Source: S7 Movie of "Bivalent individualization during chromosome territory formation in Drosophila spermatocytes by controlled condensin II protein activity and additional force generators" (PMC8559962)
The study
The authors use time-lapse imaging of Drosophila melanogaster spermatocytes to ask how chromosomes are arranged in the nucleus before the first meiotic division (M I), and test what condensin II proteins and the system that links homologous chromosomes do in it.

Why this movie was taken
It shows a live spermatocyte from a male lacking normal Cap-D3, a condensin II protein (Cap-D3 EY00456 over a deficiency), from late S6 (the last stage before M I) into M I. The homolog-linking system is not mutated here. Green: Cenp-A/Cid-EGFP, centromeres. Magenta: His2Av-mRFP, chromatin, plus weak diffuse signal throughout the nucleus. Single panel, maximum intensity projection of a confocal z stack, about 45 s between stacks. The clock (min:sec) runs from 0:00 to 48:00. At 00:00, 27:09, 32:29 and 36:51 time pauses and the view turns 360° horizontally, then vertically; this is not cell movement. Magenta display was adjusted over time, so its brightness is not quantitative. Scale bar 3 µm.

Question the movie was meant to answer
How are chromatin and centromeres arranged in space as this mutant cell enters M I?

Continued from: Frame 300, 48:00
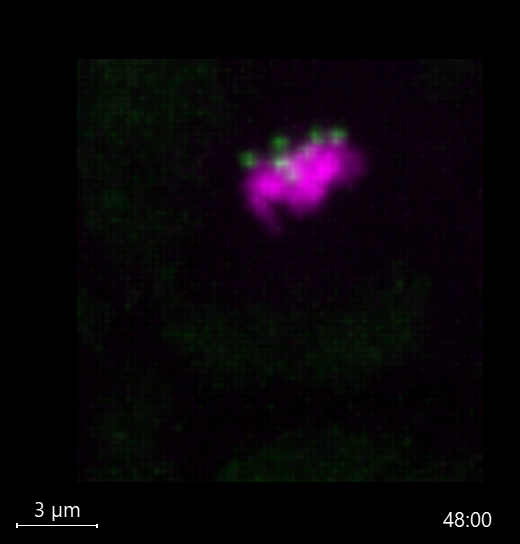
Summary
This Drosophila spermatocyte condenses its chromosomes without normal Cap-D3, while their centromeres stay neighbours. Until about 27 minutes, uncondensed chromatin lies mostly along the nuclear periphery around a dim core, without three clear territories. The resolvable Cid foci share one cap near the envelope, several beside a dense mass that is probably pooled pericentromeric heterochromatin, a residual chromocenter of the kind known from condensin II mutants [PMC9359577].

Chromatin starts gathering between about 25:24 and 28:30. Diffuse His2Av begins to fall at 27:51 and has lost its boundary by about 30:02, so the envelope has probably become permeable, marking M I entry. Condensation continues, perhaps through condensin I. By 32:29 two cords lie apart along their arms but converge on the centromere cluster. They shorten and close into a ring outline by 36:50, while a far piece appears detached from 33:48.

That piece adjoins the cord again by 37:34, and the gap between the cords fills by about 44:31. At 48:00 at least six Cid foci line one face of a single mass. The homolog linkers are not mutated, but no opposing pull on homologs or anaphase is seen.

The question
The movie answers this largely. Cid foci share one sector in every turned view at 0:00, 27:09, 32:29 and 36:51, so their clustering is real in three dimensions and persists into M I, although the group is loose, with depth differences of up to 2–3 µm. Chromatin never resolves into three bivalents: at 32:29 it forms two cords joined at the centromere cluster, and at 48:00 one mass. In the companion control movie (S3), three separate chromatin bodies, with centromeres spread among them, enter M I. A second Cap-D3 mutant cell (S5) again shows one centromere cluster joined to one chromatin mass. This fits failed separation of different chromosome pairs, mainly near centromeres, without normal Cap-D3.

However, the markers do not identify chromosomes, faint links could be blur, and the final mass alone proves little because normal bivalents also congress. A few single cells cannot establish how regular the defect is, or that Cap-D3 loss alone causes it.

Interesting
1. Arms separate while centromeric regions stay together (32:29). Other forces may part arms without condensin II but fail at pericentromeric heterochromatin; dispersive forces beyond condensin II have been inferred from how far normal territories move apart [PMC9359577]. I am fairly sure of the geometry, not the cause. Chromosome-specific DNA FISH, and condensin I depletion in this mutant, would test it.

2. Centromeres remain on one face about 18 minutes after the envelope became permeable, whereas normal bivalents are bi-oriented by about 15 minutes on average [PMC5957430], and in the control movie foci lie on opposite sides of the bivalents by then. Links between pairs might hinder bipolar attachment. Yet in the second mutant cell one focus lies apart from the other centromeres, across the mass, about 11 minutes after the envelope opened, so the one-faced arrangement is not inevitable. Imaging tubulin and Cid through anaphase in many cells would decide.

3. A chromatin piece without its own Cid focus appears detached from 33:48, draws nearer (about 1.7 to 0.4 µm in projection) and adjoins the cord by 37:34. An arm on a stretched, invisible tether seems likelier than a break, with moderate confidence. Sensitive DNA labelling could reveal a thread, cutting it by laser should stop the return, and a DNA-damage marker would test for breakage.

